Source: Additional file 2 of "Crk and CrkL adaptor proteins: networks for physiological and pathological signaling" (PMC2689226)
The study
The authors review Crk and CrkL, adaptor proteins that link tyrosine-phosphorylated proteins to downstream signaling partners. One section covers Crk in human cancers, including experiments in which Crk is depleted from tumor cell lines by siRNA.

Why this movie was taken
It belongs to a pair of films (Additional files 2 and 3) accompanying the cancer section. The text describes human synovial sarcoma cells, line Fuji, treated with either control siRNA or Crk siRNA and stimulated with the growth factor HGF. The two files carry the same caption, which refers to Crk siRNA, but file order would suggest that this one is the control; which siRNA was used here is therefore unsure. It is a single small panel (150 by 100 pixels, 90 frames) of grey, relief-like transmitted-light images, with no fluorescent marker evident. A small yellow mark at lower right is not legible. Frame interval, duration and scale are not given.

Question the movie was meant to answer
How do the shape and movement of HGF-stimulated tumor cells compare with and without Crk depletion?

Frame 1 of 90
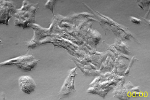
These Fuji synovial sarcoma cells live partly as colonies and partly as small groups and single cells, and the film asks whether HGF can drive them to spread, move and scatter. HGF activates the receptor tyrosine kinase Met. Work in many cell types shows that the resulting phosphotyrosines on scaffolds such as p130Cas and paxillin are bound by the SH2 domain of Crk, while its SH3 domain carries DOCK180, which activates Rac and so actin-driven lamellipodia, or C3G, which activates Rap1 and adhesion. In synovial sarcoma lines including Fuji, Crk was needed for sustained Gab1 phosphorylation, and its loss abolished HGF-induced Rac1 activation and sharply cut motility [PMC12071665]. Whether Crk is depleted in these cells is uncertain.

At the start, most cells are held in a central colony, where elongated, flattened cells lie side by side and overlap, with concave free edges between anchored tips that suggest contractile tension. Around it, some cells are already polarized: one is a long, thin spindle, and two tapered bodies are probably small groups of elongated cells. One compact, rounded body is far wider than the spindles and has a textured surface, so it is probably a tight clump of several cells. The line is thus mixed in shape before any response can be judged. The clock appears to read zero, but a still frame cannot show whether HGF has begun to act, nor which cells are moving.

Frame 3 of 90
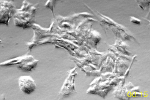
The cells are remodelling their edges while their bodies stay put, so adhesion still holds the colony together and nothing has scattered. The clock now appears to read 15, probably minutes. At the colony's left corner, a blunt foot narrows into a sharper tip that points toward the neighbouring tapered group along a fine strand. Contractile pull around a persisting matrix contact probably reshapes this corner, although small actin-driven extensions could do the same. The nearby concave edge keeps its arc, which fits the idea that it is under tension, and carries a small irregular protrusion. On the colony's far side, a slender process appears to reach the cell cluster below it.

Such local changes are ordinary for living cells and cannot yet be credited to HGF or used to judge Crk. The compact clump has neither spread nor loosened. Image contrast rose overall, so stronger relief is not evidence that cells thickened, and the faint strand and slender process may only look clearer rather than longer.

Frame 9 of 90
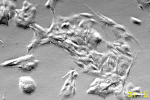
The colony's edge cells are now extending and retracting arms over tens of minutes, if the clock, now 01:15, is in hours and minutes. At the left corner the foot first stretched toward the tapered group beside it, then by the end had thickened and drawn clear of it. The web behind it has narrowed into two straighter arms, and the arc below has tightened into a sharper angle. A likely cause is actin-driven extension followed by actomyosin contraction as weak contacts release, so the persisting anchor suggested earlier was only temporary.

Below the colony, a narrow cell perched at the apex of the other tapered group has grown a long second arm back along the group, while its first tip thins to a thread reaching toward the colony. It is probably a separate cell testing two directions. Across the colony, cells next to the bright, bulging cell have become longer and more aligned, with a fine extension reaching toward it.

Protrusion and release both work here, but no cell has clearly left. The compact clump remains unspread, so responses differ between cells, and neither HGF's nor Crk's contribution can be isolated.

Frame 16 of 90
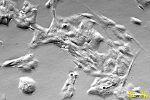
Cells in several parts of the culture round up, and two probably divide by 02:25, so proliferation runs alongside edge exploration. On the colony's lower edge, a flattened cell becomes a small refractile sphere by 02:05 and looks paired by 02:25. In the cluster beyond the colony's upper-left end, another sphere at 02:15 is double at 02:25. Rounding and pairing within 10–20 minutes fit mitosis, with matrix adhesions dismantled and the cortex stiffened, although chromosomes cannot be seen.

The narrow cell on the tapered group below withdraws both of its arms between about 01:25 and 01:35, gathers into a compact head and is a bright-rimmed sphere by 02:25. Mitotic rounding probably explains this better than a failed probe alone, although weak anchorage could have helped.

At the colony's left corner, the narrow arms fill in to form a broader sheet ending in a blunt foot, so the earlier tightening was reversible; Rac-driven lamellipodial actin could fill the web. On the far side, the outermost elongated cells extend a longer, straighter process past the neighbouring spindle's tip. The colony remains joined and the compact clump unspread, which does not reveal whether Crk is present.

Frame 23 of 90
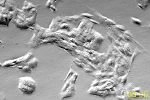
Three more cells round up or split, and one of them had been the bridge between the colony and the cell above. The thin cell spanning that gap is still stretched at 02:45; by 02:55 it is a small refractile sphere beside the upper cell, by 03:15 a pair, and by 03:35 an elongated, flattening body. The colony's corner is left as a free, squared edge. The bridge therefore probably disappeared because its cell entered mitosis and dismantled its adhesions, rather than because a tense strand snapped.

The narrow cell on the tapered group below is a pair at 02:45 and then flattens; by 03:35 it or a daughter has regrown a fine tip toward the colony and an arm along the group. Inside the colony, a third sphere appears at 02:45, pairs by 03:05 and merges by 03:15. Rounding, pairing and respreading fit division, although chromosomes cannot be seen. HGF can be mitogenic, but serum-driven cycling would look the same.

On the far side, the long thin cell opens a small fan at its outer tip while its inner end thins. Front spreading with rear release looks like the start of a migratory step, probably involving Rac-driven actin. The compact clump remains unspread.

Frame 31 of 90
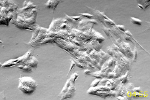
The first cell now moves bodily, and it travels toward the colony. Beside the tapered group below, the narrow cell, probably a daughter of the recent division there, lengthens its fine tip from about 04:05. It then pulls away by 04:45 as a slender body with a broadened front at the colony's edge and a thin trailing tail. Front anchorage followed by contraction of the rear would explain the shape, with Rac-driven actin a plausible engine. Its movement soon after that division suggests that a respreading daughter can reorient and migrate at once.

On the far side, the fan-tipped cell abruptly loses its long inner tail around 04:15 and shortens into a crescent against the colony, so its apparent outward step was not sustained. The neighbouring thin process keeps lengthening outward. Inside the colony, cells push lobed margins into the open bay, while the lower free edge straightens, probably under tension.

Motility is thus rising locally without scattering; the compact clump stays unspread, and Crk status remains unresolved.

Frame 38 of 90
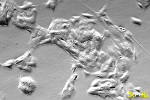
Two more cells, at the colony's upper and far margins, probably divide, so the culture keeps proliferating as well as moving. At the upper edge, a flattened, elongated cell becomes a small refractile sphere by 05:05, is a tight pair by 05:35, and flattens into the margin by about 05:55. On the far side, another cell rounds by 05:35 and is two bodies by 06:05. The sequence repeats the earlier divisions, although chromosomes cannot be seen. In other synovial sarcoma work, Crk knockdown slowed proliferation and arrested cells in G1 [PMC8065463], so continued division sits more easily with some Crk remaining, without proving it.

The narrow cell that reached the lower edge loses its tail and broadens there, then bends an arm back toward the tapered group, so its migration ends in attachment rather than escape. At the far upper end, spindle cells fork outward, while a rounded lobe enters the bay.

The colony still holds together, the compact clump remains unspread, and Crk status is unresolved.

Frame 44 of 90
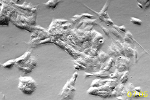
The narrow cell at the lower edge is now being drawn into the colony. Its bent arm swings away from the tapered group, shortens to a blunt stub by 06:35, sends out one more pointed process, then folds in against the margin by 07:05. Weak matrix contacts at the arm's tip probably lose to contraction and firmer cell–cell adhesion, though poor Rac-driven protrusion would also stop it escaping.

On the far side, the refractile pair flattens into the margin by about 06:35, which strengthens the division reading, although separate daughters cannot be resolved. Two new refractile rings appear abruptly, one at the lower edge by 06:35 and one beside the bay by 06:55, and both persist. They may be rounding cells, but vacuoles are equally plausible, since growth factors can stimulate macropinocytosis.

At the bay, the rounded lobe gives way to a thinner, curved cell, so its advance was temporary. The compact clump remains unspread, and remodelling still outweighs scattering.

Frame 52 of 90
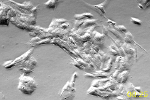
The forked spindle cell at the colony's far upper margin now makes the clearest outward move so far, shifting its body by roughly the width of one rounded, dividing cell. As its body advances along its two outer arms, its rear thins into a long strand that ends at the margin beside a cell which rounds up by 07:35. Front traction probably outpaces rear release, with Rac-driven protrusion a plausible engine, but that neighbour's rounding may also have loosened the rear. This is a migratory step but not yet detachment.

Division also continues. The rounded neighbour at the strand's base looks paired by 08:15 and elongates by 08:25. The refractile ring beside the bay becomes a pair by 07:15 and a flattened, pointed cell edge by 07:35, favouring mitosis over my vacuole alternative, though chromosomes remain unseen. The lower-edge ring fades without a clear pair, so a vacuole fits it better.

The narrow cell straightens into the lower margin, where cells align lengthwise, probably along tension. Near the left corner, the tapered group stretches a tip until it meets the colony, so contacts form even as another cell pulls outward. Crk status remains unresolved.

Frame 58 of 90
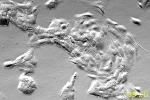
The colony is rearranging internally more than it is dispersing, and its cells are settling into curved, aligned bands. Along the lower free edge, the long bundle shortens and a cell beside it flattens, ending with a sharp tip directed back along the margin by 09:25. Sliding along neighbours would explain this, as would contraction of the bundle followed by new Rac-driven protrusion. The lobed cell beside the bay broadens into the open space, and by 09:25 only about a fifth or less of the bay's starting smooth floor is left, while cells on the far side stretch into a curved chain.

The forked spindle cell keeps advancing: its fork moves outward and flattens into a broader front, but its rear stays tied to the margin. Slow release of the rear still seems to limit its escape.

Near the left corner, the tapered group's spindle and its flattened neighbour broaden side by side. A short point on the compact clump's rim and a curved process of the flattened cell above it have met, from about 08:45, so both sides probably contributed to the contact. The clump itself now looks faceted, as several packed cells would. Protrusive activity persists, without scattering that could indicate Crk status.

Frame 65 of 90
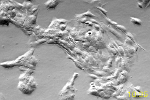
Three cells inside the connected colony round up within half an hour of each other, while its outer cells keep probing. Near the upper margin, a bright body at 09:55 is a sphere by 10:05, is clearly double at 10:25 and begins to flatten by 10:35. In the cluster at the lower end, a refractile ring appears by 10:05 and is a pair at 10:35. Both fit mitotic rounding and separation. A similar ring appears in the colony's interior by 10:25 but is still single, so a vacuole remains possible.

The forked spindle cell's broad front thins and its body becomes compact nearer the colony, still tethered, so its outward advance has at least stalled. Front adhesions probably weakened before the rear released. Along the lower edge, the sharp-tipped cell merges into a smoother, aligned margin, then shows a short tip again.

The spindle of the tapered group near the left corner extends a longer outer arm, and the thin contact between that group and the compact clump broadens into a firmer one. Cells still protrude and probably proliferate without scattering; Crk status remains unresolved.

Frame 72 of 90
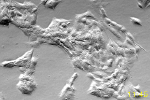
The recent round of suspected divisions now runs to completion. The interior ring is a pair by 10:45 and has largely flattened into its neighbours by 11:15, which favours mitosis over my vacuole alternative, although chromosomes remain unseen. The upper-margin and lower-end pairs also flatten by about 10:55, consistent with daughters rebuilding matrix adhesions.

The colony's smooth lower edge breaks up between about 10:55 and 11:15: the aligned bundle ends farther back, and the cell beyond it forms a broad, blunt margin bulging into free space. Loss of contractile alignment together with Rac-driven spreading could explain this, but the cell does not detach.

At the upper left, a refractile spindle emerges beside the neighbouring cluster and slides across to the cell above between about 10:55 and 11:35, covering roughly two widths of a rounded, dividing cell. By 11:45 a thin strand still ties it to the cluster it passed. This strand is probably the trailing tail of a migrating cell, with the rear adhesion slow to let go. The forked spindle cell's outer end is now slim and turned more upright, while its rear stays in the chain, so its escape remains stalled. The compact clump keeps its rounded bulk, and Crk status is unresolved.

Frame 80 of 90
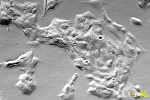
Two colony cells are probably entering mitosis. A dimple near the bay at 12:35 becomes a sharp refractile ring by 12:55, while a second ring appears near the lower edge and looks smaller and less regular by 13:05. Earlier rings that became pairs support mitotic rounding, but neither has visibly paired, so vacuoles or dying cells remain possible. A smaller interior ring, faint from about 11:55, changes slowly and fits a vacuole better.

The spindle that crossed to the cell above lets go of its trailing strand by about 12:15, completing its step away from the neighbouring cluster. A long, thin process then grows down from that site beside the colony by 12:55. Rear release under tension followed by actin-driven extension at a new front would explain the sequence. The tapered group's spindle also lengthens outward, and its neighbour sharpens a tip on the opposite side.

The forked spindle's outer end thins to a fine tip while its body stays in the chain, so its advance remains stalled. The compact clump keeps its bulk, though its outline has grown more lobed. Cells keep probing and probably cycling without scattering; Crk status remains unresolved.

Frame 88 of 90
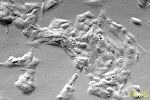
Two colony cells now probably complete mitosis, which favours division over vacuoles or cell death for the rings near the bay and lower edge. The lower-edge ring elongates by 13:15, is a pair by about 13:25–13:35 and begins merging into the flattened margin by 13:45. The bay cell stays round until about 14:05, elongates by 14:15 and is a pair at 14:25. More than an hour of rounding before a quick split suits mitosis, and it is longer than in the other cells here, so this division may have been delayed; chromosomes remain unseen. The smaller interior ring fades by about 13:15 without pairing, so a vacuole still fits.

Soon after the lower-edge pair flattens, that margin extends a short point that nearly meets the tapered group's narrow tip below by 14:25. Renewed actin-driven spreading, perhaps by a daughter, could explain this. The smooth ridge of the tapered group near the left corner becomes lobed, probably through contraction or ruffling, while the far-side spindle's fine tip lengthens slightly.

The compact clump is now irregular in outline and joined to its neighbour by a broad neck, so its cells are slowly loosening. The colony stays connected, and Crk status remains unresolved from this film alone.

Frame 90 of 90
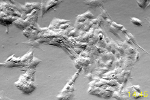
The colony ends the film making contacts rather than scattering. The short point on the lower margin and the narrow tip of the tapered group below close their gap, forming a continuous thin bridge by 14:45. Actin-driven extension from one or both sides probably brought them together, but a firm junction cannot be confirmed. At the far upper margin, fine strands now reach toward the cell above, while the long process beside the upper-left colony shortens, probably because its tip lost anchorage.

The bay cell's pair draws into one elongated, irregular body by 14:45. Earlier pairs in this colony lost their two bright outlines in the same way as they began to flatten, so this fits early respreading of daughters, although the film ends before they can be told apart.

Over nearly 15 hours, cells protruded, retracted, took short migratory steps and probably divided many times, yet the colony stayed connected. The compact clump has loosened into an irregular mass with a broad neck to its neighbour. Limited dispersal could fit Crk loss, while frequent division argues against a strong loss; control cells under the same optics would be needed to separate these.

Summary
HGF-treated Fuji cells move by extending actin-driven processes, anchoring them and contracting, and they interrupt this to round up and divide. Over nearly 15 hours, protrusion was steady but rarely became travel. At least fourteen cells rounded into small refractile spheres and then paired, from about 02:25 to 14:25, probably dividing, though chromosomes were not visible. Two early changes that look like failed contacts were part of this: a narrow cell below the colony drew in its arms by 01:35 and paired at 02:45, and the cell bridging the colony to the one above rounded at 02:55 and paired at 03:15.

The narrow cell, probably a daughter, crossed to the colony by 04:45 and was drawn into its margin by about 07:05. The forked spindle moved outward around 07:05–09:25, then stalled with its rear attached. A spindle slid from beside the neighbouring cluster to the cell above around 10:55–11:35 and released its tail by about 12:15. The bay inside the colony was mostly occupied by about 09:25. The compact rounded body, about 2.5 times as wide as a dividing cell, is probably a clump; it joined its neighbour from about 08:45 and ended irregular in outline.

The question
The movie answers only partly: it shows one condition, its siRNA is uncertain, and there is no view before HGF. The colony does not scatter: frames 1, 44 and 90 show it connected, and frames 44 and 72 show the forked spindle still linked. In synovial sarcoma lines including Fuji, losing Crk abolished HGF-induced Rac1 activation and cut motility [PMC12071665], so limited travel could fit depletion. But Crk knockdown also slowed proliferation with G1 arrest [PMC8065463], so frequent division here argues against strong loss. The companion film does not settle this. Its spindle cells rearrange more, not less: over an hour the image pattern correlates at about 0.24, against 0.70 here, and single spindles leave the colony between about 08:00 and 10:45. It uses different optics and apparently a smaller scale, so the two cannot be compared directly. File order alone does not show that this film is the control. A verdict needs matched films, confirmed knockdown and cell tracking.

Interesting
1. The colony fills its internal bay while its outer edge hardly disperses (frames 4, 24, 44, 58). Cell–cell adhesion may direct motility inward, or proliferation may simply crowd the gap. I am confident of the filling, not the cause. Nuclear tracking with division blocked, and cadherin inhibition, would separate these.

2. Division itself may break and remake contacts. The bridging cell vanished from the gap as it rounded (frames 18–21), and the narrow cell migrated within about two hours of pairing (frames 18–31). The order is clear in these two cells; that division triggers movement is a guess. Labelled nuclei and paxillin, and comparison of recently divided with undivided cells, would test it.

3. The compact clump loosens after meeting its neighbour around 08:45 (frames 54, 72, 90), though it had already put out a short point of its own. Contact may promote spreading, or the clump may have been loosening anyway. Confidence is low with one clump. Membrane labels, traction imaging and comparison of touched with untouched clumps would help.

